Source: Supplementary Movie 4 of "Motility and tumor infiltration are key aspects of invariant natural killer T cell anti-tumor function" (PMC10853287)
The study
The authors use two-photon intravital imaging through a dorsal window chamber in anaesthetised, tumour-bearing mice to follow iNKT cells in and around tumours, and test what tumour cells and macrophages do to their behaviour.

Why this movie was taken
It extends the basic description of iNKT cell behaviour to a second tumour type, B16F10. Wild-type mice carry 10-day-old B16F10 tumours expressing mCherry (red). iNKT cells expressing GFP (green) were expanded in culture and transferred into the mice, and were imaged 48 h after transfer. Left panel: tumour periphery; right panel: inside the tumour. The methods place the imaging field about 50–150 µm from the tumour edge. Scale bars 20 µm. The printed clock (h:mm:ss) runs from 0 to about 19 min over about 300 frames, roughly 3.8 s per frame; the methods state one image every 2.5 s.

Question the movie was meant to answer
How do transferred iNKT cells move at the periphery of a B16F10 tumour and inside it, and does their movement differ between the two places?

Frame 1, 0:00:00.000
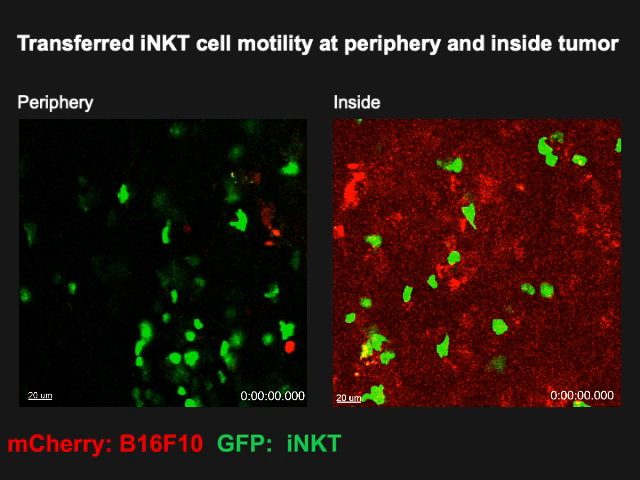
Invariant NKT cells are T cells whose semi-invariant receptor reads lipid antigens on CD1d, often displayed by macrophages and dendritic cells. Like other effector T cells, they normally search tissue by amoeboid crawling: actin pushes out a leading edge, myosin contracts the rear, and antigen contact can trigger a calcium-driven stop. Here the tumour is B16F10 melanoma, a line generally reported to carry little CD1d, so any arrest inside it might depend on host cells, which are unlabelled, or on physical crowding. The experiment asks whether iNKT cells that have reached the tumour keep crawling within it as they do at its edge.

By 48 h the transferred cells have left the blood or are still in vessels, which are not marked, and they occupy both sites. At the periphery, GFP-positive iNKT cells are numerous and unevenly clustered, with only a few mCherry-positive melanoma cells or fragments nearby; the dimmer ones probably lie deeper or shallower. Several are elongated or bent, a shape typical of polarised, migrating cells. Inside, iNKT cells sit scattered through a nearly continuous mCherry-positive mass, so entry is clearly possible. Many there are compact, yet a few taper. Shape only hints at motility; the coming frames must test it.

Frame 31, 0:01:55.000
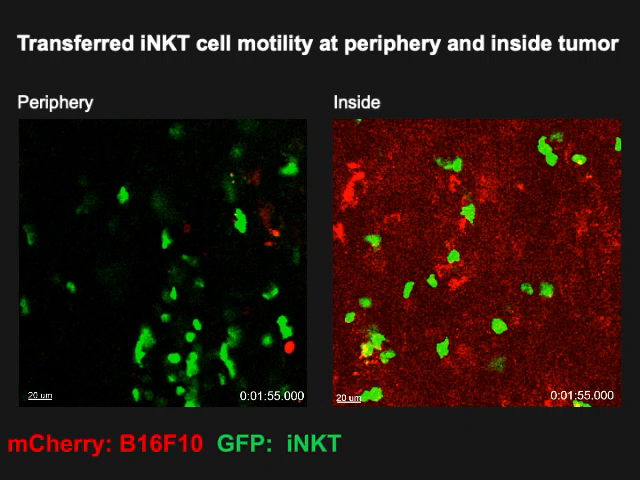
Over these two minutes, the peripheral iNKT cells remodel strongly and a few begin to creep, while those inside the tumour barely leave their places. In the dense peripheral cluster, a compact cell stretches to about twice its length. A long bent body beside it lengthens by roughly a cell diameter, which fits actin-driven protrusion, although overlapping cells could add to the apparent length. Above the cluster, a rod-shaped cell draws up into a wedge as its centre moves about 5 µm toward the cluster, a first sign of net crawling. Nearer the scattered melanoma cells, a lobed iNKT cell draws in its side lobes and becomes a narrower body, and another stays beside a rounded mCherry-positive cell.

Inside, the tapered cell gradually withdraws its process while its body stays put, and most others shift by only a micrometre or two. They are therefore still contractile but not translocating. Crawling T cells in other tissues often cover 10–20 µm in this time. Arrest through receptor contact with host cells or confinement by packed melanoma cells could each explain this. Several peripheral cells are also nearly stationary, so the difference between sites is so far modest.

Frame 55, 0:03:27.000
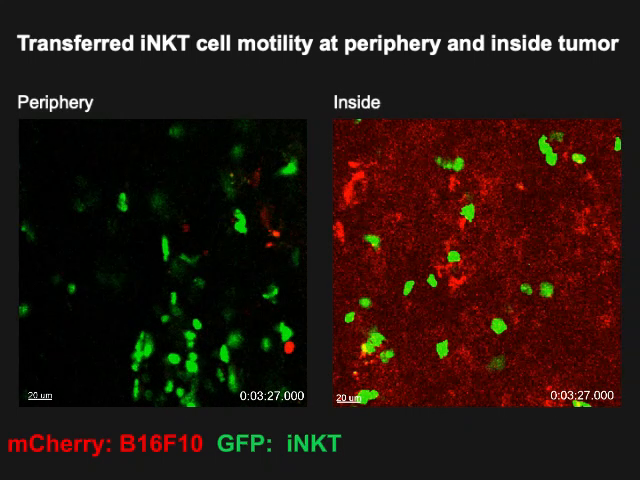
The peripheral iNKT cells now start to travel, while those inside the tumour remain almost fixed. Above the dense peripheral cluster, a wedge-shaped cell narrows into a rod; its front advances nearly 10 µm toward the cluster while its rear follows by less than half as much, as expected if actin extends the front before myosin pulls up the rear. The cell beside the rounded melanoma cell withdraws its far end and broadens near that neighbour. This could be a contact, but a two-minute pairing without calcium or killing data does not show recognition.

Within the cluster, the long bent body separates into two because its lower part crawls away, covering about 10 µm along the body's long axis as it dims, probably while shifting somewhat in depth. They were therefore probably adjoining cells; division is possible but less likely.

Inside, most cells keep both position and outline, with only slight edge changes. The contrast is growing: some peripheral cells now move at 4–7 µm/min, although many others stay near their places. Crowding or receptor-driven arrest remain unresolved.

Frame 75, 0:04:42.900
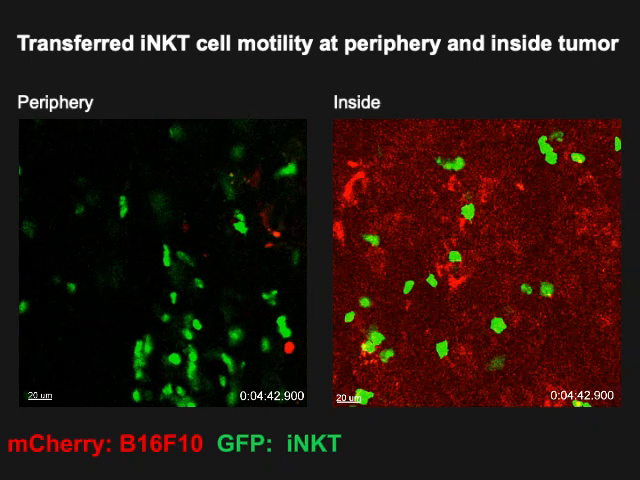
The peripheral iNKT cells now show clear net crawling, while those inside the tumour remain parked. The rod-shaped cell above the dense cluster keeps its heading and advances another 6–7 µm; its rear moves slightly farther than its front, shortening the body. Persistent polarity with rear retraction fits actomyosin-driven migration at about 5 µm/min, close to the mean of 4.3 µm/min reported for CD8 T cells at the edge of a B16-derived melanoma [PMC7387409]. The cell that separated from the long bent body runs about 14 µm the same way, dimming as it nears the field edge, and the one it left behind starts along its path. Many cells in the cluster are elongated along roughly this axis, so collagen fibres or a vessel, both unlabelled, probably guide them.

The iNKT cell beside the rounded melanoma cell stretches away from it and its near end draws back slightly, which weakens my reading of a contact.

Inside, nearly every cell holds its place and outline, even where neighbours touch. Arrest this uniform is more than a brief pause in searching, but the movie still cannot separate crowding from host-cell signals.

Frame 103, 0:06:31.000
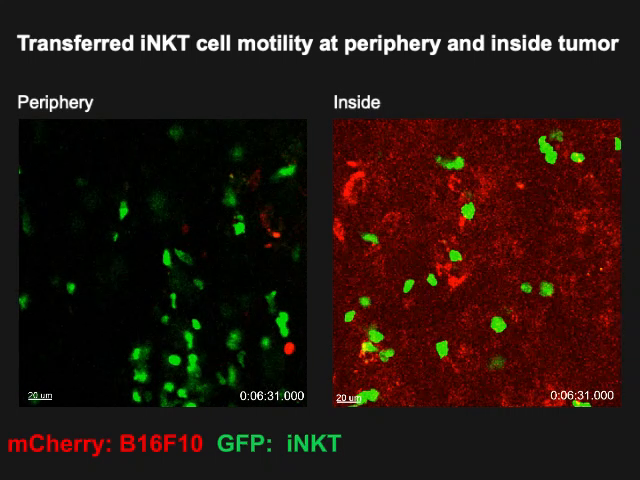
The peripheral iNKT cells crawl at unequal, unsynchronised paces, while those inside the tumour stay arrested. The rod-shaped cell above the dense cluster has stalled: it shortens and broadens into a wedge, and its front barely advances, so its polarity was brief. Meanwhile the cell left behind by the long bent body turns onto the cluster's common axis and travels about 11–12 µm along it, following the route its former neighbour took. A column of cells flanking the cluster also empties from its trailing end by about 9 µm in the same direction. Two cells using one path in turn strengthen the case for a tissue track. Just above the cluster, a compact cell extends a narrow process late in the interval, probably as actin starts a new protrusion.

The iNKT cell beside the rounded melanoma cell extends farther away but remains nearby, with no clear sign of engagement. The three-lobed cell above it pulls into a tapered shape.

Inside, a few edges ripple, and one cell near the lower tumour margin of the field spreads slightly, but cell bodies hold position. The tumour-cell mass, host signals or both probably sustain the arrest inside.

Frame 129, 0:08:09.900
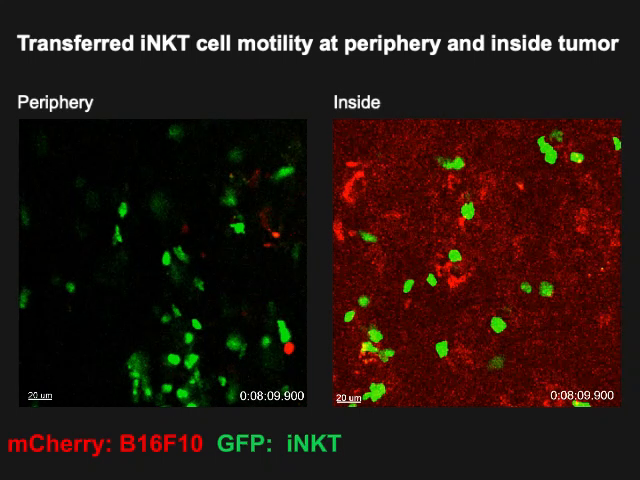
The peripheral iNKT cells keep crawling, and the one beside the rounded melanoma cell now reverses course. After retreating by a few micrometres, it straightens, draws in its far end and advances about 5 µm until the two appear to touch. Such a return fits repeated probing by a shifting actin front. Whether its receptor recognises anything there is untested.

The cell travelling along the cluster's shared axis keeps going for about another 16 µm before it dims toward the field edge. It has moved for more than four minutes without a clear stop, so some peripheral cells hold their polarity much longer than others. Above the dense cluster, a narrow cell bends and slides about 10 µm toward its neighbours. The fading of the tapered cell above the melanoma-associated one probably reflects a depth change. The former leading cell remains stalled.

Inside, one iNKT cell near the lower margin reshapes from a flattened form into a lobed body, shifting its centre perhaps 5 µm; nearly all others stay put. Protrusion is therefore possible within the mass, so the arrest is not complete paralysis, but translocation remains rare.

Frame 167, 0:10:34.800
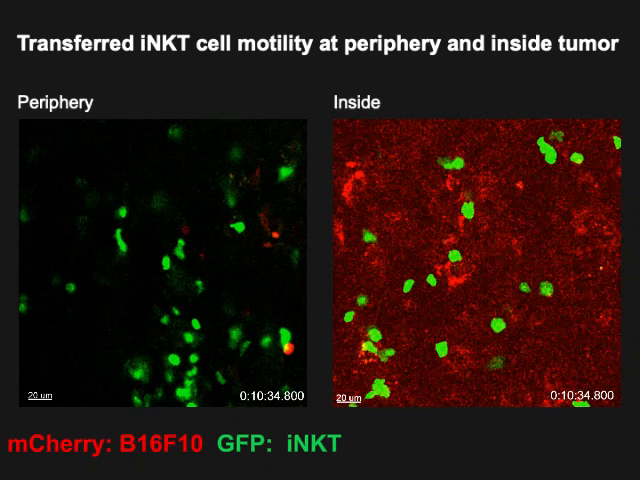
The peripheral iNKT cells keep remodelling, and the one beside the rounded melanoma cell now settles into closer contact. It shortens from an elongated to a compact body, and a GFP–mCherry overlap appears by about 9:00 and persists to the end of the interval. This strengthens the case for a sustained encounter, though overlap in depth could mimic it, and the melanoma cell shows no clear blebbing or loss of mCherry that would suggest killing.

Above the dense cluster, one of two neighbouring cells extends a narrow process away from the cluster while the other shifts about 4 µm toward it, so any shared guidance is loose. Farther from the cluster, a ragged cell lengthens into a curved rod, probably by renewed polarisation, and the cell near the mCherry-positive fragments rounds up with a thin process remaining.

Inside, a flattened cell becomes rounder and the lobed cell near the lower margin changes outline, but almost none relocates. Their arrest has now lasted over ten minutes, longer than a typical search pause.

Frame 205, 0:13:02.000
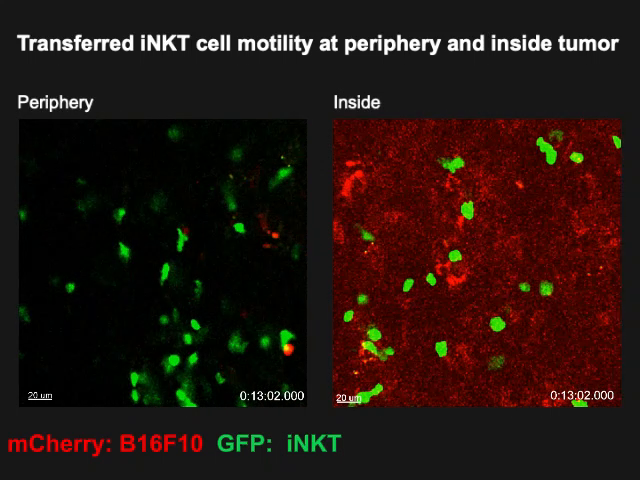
The peripheral iNKT cells mostly crawl one way along a shared axis, but one now goes the opposite way, so tissue tracks probably guide them alongside any attractant gradient. Of the two neighbours above the dense cluster, one elongates and shifts about 8 µm away from it, until its tip meets a faint mCherry-positive body by about 11:50, while the other stretches and moves about 7 µm toward it. The curved rod draws up its rear and shortens as its centre advances a similar distance in the cluster's direction, consistent with myosin-driven retraction after protrusion.

The melanoma-associated cell nearly lets go. It broadens into a wedge and sends processes sideways, and its overlap with the target falls from almost half the target's area to about a tenth near 11:50, leaving only its tip there; it then pushes forward and regains the overlap by 13:02. This looks more like renewed probing than a fixed synapse. The melanoma cell stays round and mCherry-positive, so killing is still not evident.

Inside, the lobed cell near the lower margin stretches along the tissue, perhaps joined in outline by a neighbour at the field edge, and another cell tapers. The rest stay put, so failure to translocate, rather than loss of shape change, still best describes this site.

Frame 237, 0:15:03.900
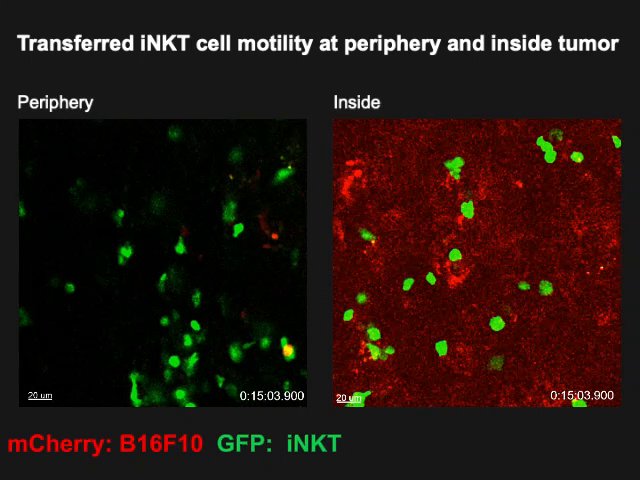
The peripheral iNKT cell paired with the rounded melanoma target now spreads over it, tightening an encounter that began about six and a half minutes ago. Its wedge narrows by 13:43, GFP overlaps nearly all of the mCherry by about 14:10, and by 15:03 it rims the far side as much as the near one. Wrapping or sliding over the target would explain this, although stacking in depth remains possible. The target keeps its shape and mCherry, so death is still not shown; being smaller than its partner, it could be a melanoma fragment.

Above the dense cluster, the cell that met the faint mCherry-positive body draws its tip back by about 2 µm and becomes a teardrop. Its neighbour continues about 6 µm toward the cluster while dimming, probably changing depth, and another cell just above the cluster moves about 8 µm the same way. A cell left of the melanoma pair sends out a thin process, but its body hardly moves.

Inside, the stretched cell at the lower margin retracts by almost 10 µm into a more compact form, and the upper cell becomes more lobed. One iNKT cell in the small interior group pulls off the mCherry-positive granules it had overlapped and shifts about 6 µm. Nearly all others stay fixed: protrusion and contraction continue there with only short travel.

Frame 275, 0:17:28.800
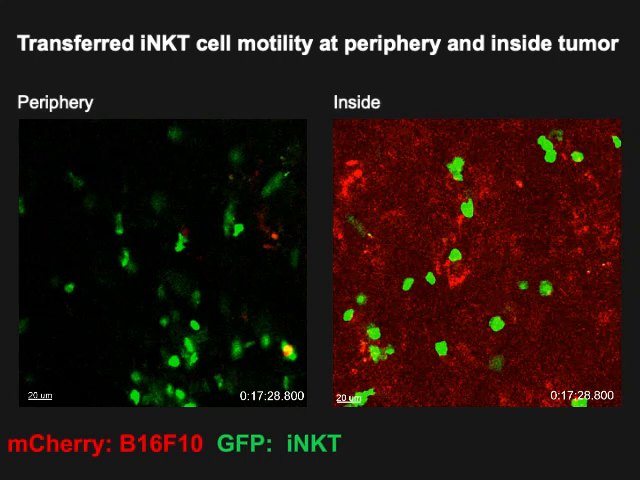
The peripheral iNKT cell on the melanoma target keeps its hold while its body slides around it, as a motile cell might while staying attached. Its GFP was split evenly across the target at 15:04, but by about 16:30 more than two-thirds of the part beyond the target lies on the side opposite its approach; the target remains rounded and mCherry-positive about nine minutes after overlap began, so killing is still not shown. Above the cluster, the teardrop cell becomes ragged and its tip reaches the faint mCherry-positive body again, so that encounter is intermittent. Farther out, two cells lengthen into rods, and one of them also advances about 13 µm toward the mCherry-positive fragments, showing renewed polarised migration. A long body at the cluster's lower edge resolves into two, probably adjoining cells separating.

Inside, one cell near the side of the field sends out a long process, thins into a dim strand and then frees its rear, shifting its centre about 14 µm. This is the first clear translocation there; the cell is probably threading a narrow gap, and its dimming could come from thinning, a small depth shift or both. The lower-margin cell extends again, yet nearly all others stay fixed. The mass therefore permits occasional movement, which argues against uniform physical trapping but does not identify what holds the rest.

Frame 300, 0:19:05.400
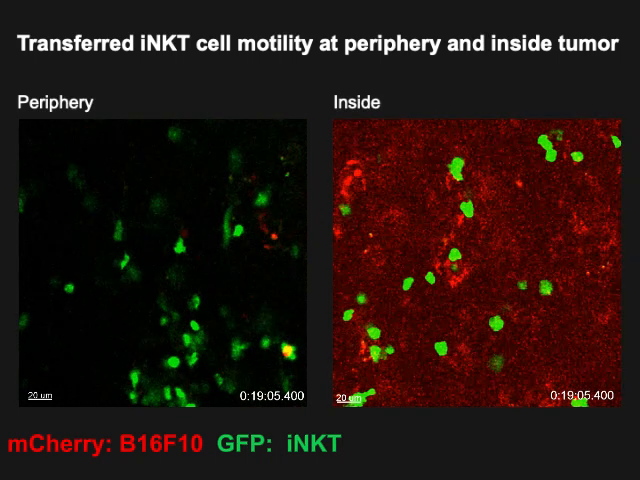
The iNKT cells at the periphery are still crawling, and inside the tumour one cell completes a real translocation. The rod-shaped cell near the mCherry-positive fragments first pushes its front forward by roughly 10 µm, then slows it while the rear draws in, ending as a compact body with its centre about 15 µm away; this fits myosin-driven rear contraction after extension. The cell on the rounded melanoma target pulls its trailing lobe closer but stays attached. The encounter has lasted more than ten minutes since overlap began, interrupted by one near release, with the target still mCherry-positive, so killing remains unshown.

Inside, the dim strand gathers at its leading end by about 18:15, then rounds up and brightens roughly 15 µm from where it was. A cell can evidently thread the mass at a normal T-cell pace, so crowding alone is a weaker explanation, although local gaps may differ. Nearly all the others remain parked. In these two fields, motility is therefore more common at the edge, but the cause of the interior arrest stays open.

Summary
Transferred iNKT cells occupy both sites, but most translocation occurs at the edge. Peripheral cells crawl by cycles of protrusion and rear contraction. A rod-shaped cell above the dense cluster advances until about 4:43, stalls, then resumes after about 9:00; within the cluster, two cells follow one path in turn (1:55–8:10), the second for over four minutes without a clear stop. A flanking column of cells empties by about 40 µm by 13:02. Most travelling cells share one direction, well beyond the small tissue drift, and one moves opposite, which suggests unlabelled tracks with a directional bias. Yet some peripheral cells, including one far from the cluster, hardly move in 19 minutes. One iNKT cell first stretches away from a rounded mCherry-positive body, returns by 8:10, overlaps it from about 8:30, almost lets go near 11:50, then spreads over it to the end, without visible killing.

Inside the mCherry-positive mass, most iNKT cells keep their positions throughout; a small shared displacement is probably tissue drift. Their edges still change, and several early tapered or angular cells become compact. One cell reshapes repeatedly at the lower margin, one slips off mCherry-positive granules by about 6 µm (13:02–15:04), and another travels about 28 µm between 15:04 and 19:05. Host cells, matrix, vessels and calcium are unlabelled, so what holds the cells remains unknown.

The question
At the periphery, iNKT cells move intermittently, reshape and change direction, with a stationary minority. Inside, nearly all remain arrested despite local shape changes. In cells that could be followed for at least three minutes, mean speed over one-minute steps was about 1.5 µm/min at the periphery and 0.3 µm/min inside, after correcting for drift. Dim and fast cells are often lost, including the interior traveller during its late run (15:04–19:05), which is a clear exception to the arrest. The direction agrees with CD8 T cells in a B16-derived melanoma, faster at the edge than in the core (4.3 against 1.4 µm/min) [PMC7387409]. The companion movie of a 10-day MC38 tumour shows the same order with faster cells at both sites, so this B16F10 periphery is itself rather slow.

The movie answers the question partly. It clearly shows different movement in these two fields, but one field per site and depth shifts prevent a population estimate. It does not test tumour-cell or macrophage control; crowding, contact-driven arrest and other local signals remain possible.

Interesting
First, one interior cell travels at about 7 µm/min after moving only about 5 µm in 15 minutes. Arrest may be reversible, or a gap may have opened. I am fairly confident of the movement, not the cause. Longer three-dimensional imaging with matrix and macrophage labels, plus CD1d blockade, could separate these.

Second, several interior cells change from tapered to compact while staying put, as with the tapered cell at 0:00 that is rounded by 4:43. This could mean lost polarity, stable contact or imaging stress. I am moderately sure of the change. Calcium and F-actin reporters, with lower laser exposure as a control, would help.

Third, the peripheral iNKT cell stays with its mCherry-positive partner for over ten minutes but nearly detaches midway before covering it. Parental B16 melanoma does not activate iNKT cells unless given CD1d [PMC11660903], so direct recognition of a melanoma cell is less likely than attachment to a fragment or contact through an unlabelled phagocyte. I am moderately sure of contact. Macrophage labelling, membrane markers, CD1d-deficient tumours and a caspase reporter could distinguish these.

